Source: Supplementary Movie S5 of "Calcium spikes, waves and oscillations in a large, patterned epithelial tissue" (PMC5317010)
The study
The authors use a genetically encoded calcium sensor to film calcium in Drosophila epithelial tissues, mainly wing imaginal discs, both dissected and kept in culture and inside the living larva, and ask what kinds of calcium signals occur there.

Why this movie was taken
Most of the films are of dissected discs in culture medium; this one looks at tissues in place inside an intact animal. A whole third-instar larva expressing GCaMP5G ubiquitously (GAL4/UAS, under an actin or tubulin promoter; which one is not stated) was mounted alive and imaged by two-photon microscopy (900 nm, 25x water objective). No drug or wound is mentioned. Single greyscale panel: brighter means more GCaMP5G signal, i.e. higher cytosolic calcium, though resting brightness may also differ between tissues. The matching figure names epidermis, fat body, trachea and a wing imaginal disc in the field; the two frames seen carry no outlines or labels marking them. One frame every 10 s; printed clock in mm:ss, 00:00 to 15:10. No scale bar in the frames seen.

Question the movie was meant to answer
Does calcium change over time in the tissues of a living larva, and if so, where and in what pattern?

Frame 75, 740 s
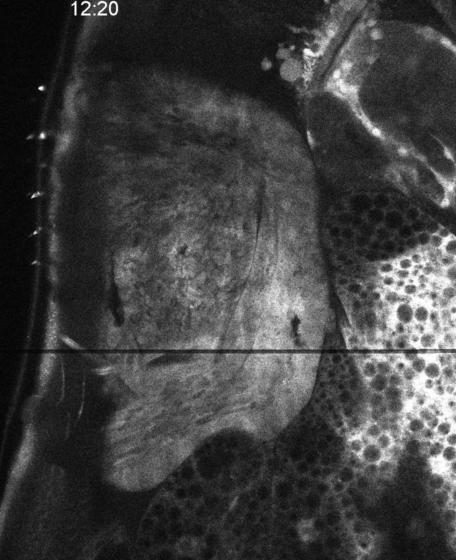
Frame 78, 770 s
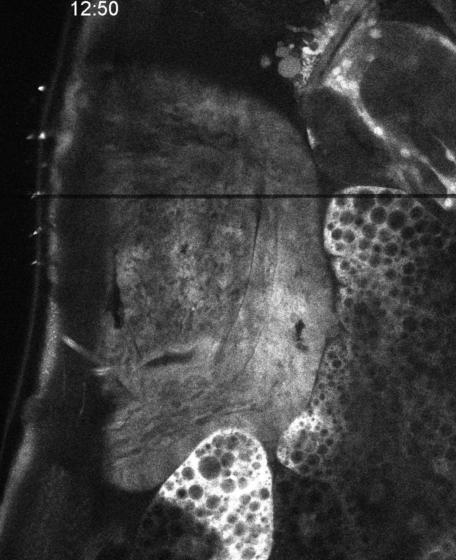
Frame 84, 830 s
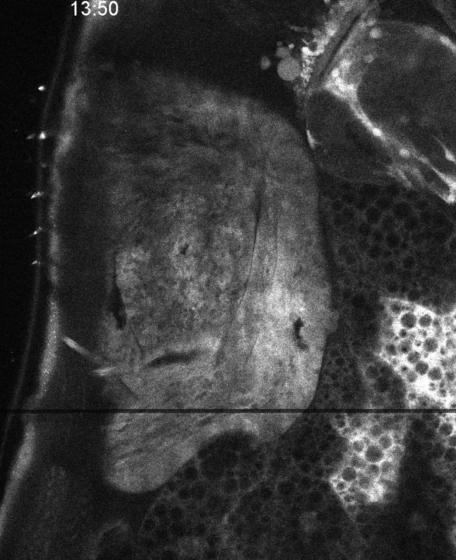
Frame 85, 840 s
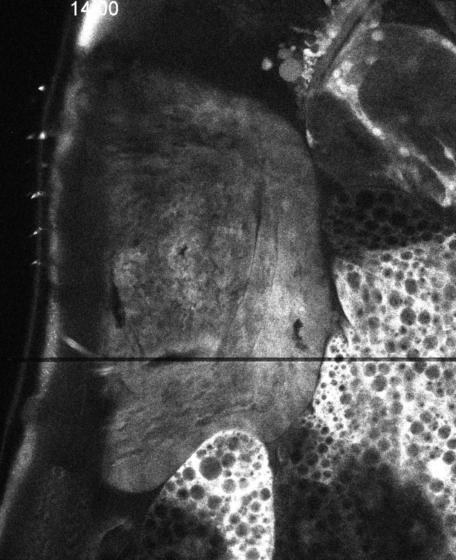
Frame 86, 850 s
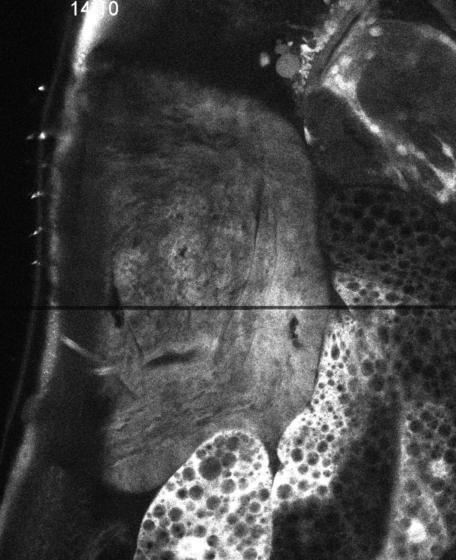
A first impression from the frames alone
Fat-body waves may recirculate around a loop rather than start anew each time. Seen: calcium climbs the far side at 740 s, reaches the disc margin at 750 s, the lower tip at 770-780 s and the lower field edge at 800 s. It then shifts to the far side by 820-830 s, is at the margin at 840 s, the tip at 850 s and the column below at 870 s. The route repeats in the same sense, with about 100 s between passes at the far side and margin. The 520-550 s wave follows the first part of it. Known: circulating re-entry occurs when circuit time exceeds refractory time, and cells here refire after about 40 s. Inference: a re-entrant loop could set the late rhythm without a pacemaker or a hormone pulse. A lower far-side patch also fires on its own at 790-800 s, so independent sources remain possible.

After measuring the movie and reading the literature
Fat-body calcium swirls once, but no proven loop
In one living fly larva, a calcium wave in fat tissue made one nearly circular sweep in 15 minutes, but another front coming from the picture's edge was already climbing to the starting point, so the sweep is not shown to drive itself round a loop.

What the loop claim most needs could not be tested: no ablation, no gap-junction block and no wider field exist for this film, and 10 s sampling is too coarse for a phase map. The claim rests on one larva, seven passes and at most one completed lap.

The sequence the first reader described is there. From about 740 s activity covers the far side, passes along the disc margin to the tip (770-780 s), down a column of cells (790-800 s), across the bottom (810 s) and up a diagonal cell (820-830 s). Far side and margin refire about 100 s after their first pass, then tip and column. On a kymograph along this path frames 76-89 form one unbroken diagonal, unlike the other passes.

Does the wave feed itself? Three measurements argue against it. First, in 7 of 7 far-side firings a patch at the right or lower field edge lights beforehand. In the key pass a separate triangular cell at the lower edge lights at frames 80-81, its front reaches the foot of the far side in 83, and the far side fires in 84; in 83 the diagonal cell has not joined it. Second, the diagonal return cell fires clearly upward in 1 of 7 passes, clearly downward in 3, and unresolved in 3. The 520-550 s wave runs down both arms, so it shares the first part of the route without circulating. Third, the next lap ends at the bottom edge at 870-880 s, and the diagonal stays dark for the last 30 s. Spacing of 100-120 s also preceded the sweep.

Some results go the other way. The sweep is strongly directional. At frame 84 the diagonal and far side touch at a low threshold and separate only at a higher one, and the dim gap I first saw there overlapped a black scan line. So the diagonal may have helped. In one pass (frame 63) the edge activity is interrupted, so precedence is shown, not conduction.

The best reading, inferred, is several local trigger waves from sources inside and outside the field, whose timing once gave a lap-like sweep. This fits the nearest paper I opened, on larval fat body: local waves from multiple pacemakers, beside faster hormone-driven head-to-tail waves. The source paper reports repeating fat-body waves; in what I read it does not analyse their paths, and Fig. 2A stops at 05:40. No other movie is listed as showing fat body.

A larger circuit outside the field or plane stays open. The single sweep is seen; the loop and its pacing role are not shown.

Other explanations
1. Sustained re-entry round an in-field loop: 10%. For: one continuous sweep, about 100 s per turn; tip refires after 50 s (73 to 78); contact of diagonal and far side at frame 84 at low threshold. Against: upward return in 1 of 7 passes; next lap not completed in field; far-side foot lit before the diagonal reaches it; similar spacing without rotation.
2. Larger loop or spiral outside the field or plane: 13%. For: fronts leave at the bottom and enter at the right or lower edge. Against: entry side varies (2 right, 5 lower); no continuous link seen; the corner patch grows by 78-79, before the column front reaches the bottom. Not excluded.
3. Adipokinetic hormone (AKH) pulses carried by hemolymph set each front directly: 5%. For: AKH triggers larval fat waves. Against: published global waves run head-to-tail at about 40 um/s, period 300 s; here tip to diagonal top is about 4 px/s, about 1 um/s by the Fig. 2 bar, whose calibration I doubt. Steady AKH permitting local waves stays open.
4. Optical or sampling artefact: 2%. Against: sharp cell-bounded fronts, small late drift. For: the black scan line did distort one of my own measurements, and 10 s sampling leaves direction unresolved in 3 of 7 diagonal firings.

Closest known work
PMC11696257 (opened, passages), Nat Commun 2025, is nearest: in larval fat body, AKH-triggered global head-to-tail waves in vivo, plus local waves in vivo and ex vivo from multiple independent pacemakers, spreading randomly as gap-junction (Inx2/Inx3) trigger waves at about 2.5 um/s. Same: tissue, stage, local multi-source waves. Differs: searches for loop, circular, clockwise and spiral returned no passage on rotation. Left as new: only a single lap-like sweep in one larva.
PMC11213180 (not opened): its preprint.
PMC5317010 (opened): source paper; fat-body waves reported, paths not analysed.
PMC8601605, PMC4980486 (opened by keyword): wing-disc waves; no match for spiral, rotation or re-entry.
PMC6195347 (not opened, abstract only): spiral waves in cardiac monolayers.

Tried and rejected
The dim gap at frame 84 as decisive evidence: withdrawn, since it overlapped the black scan line and the two regions join at dF>30 once it is masked. 'The return arm always fires from above in other passes': narrowed to 3 of 7, with 3 unresolved. 3D connected components merge most fronts and linking depends on threshold, so connectivity proves no circuit either way. The directional index is biased positive by the asymmetric path, so it was used only to compare passes. Absolute speed not relied on: the Fig. 2 bar makes fat cells implausibly small. No phase-singularity map at 10 s sampling.

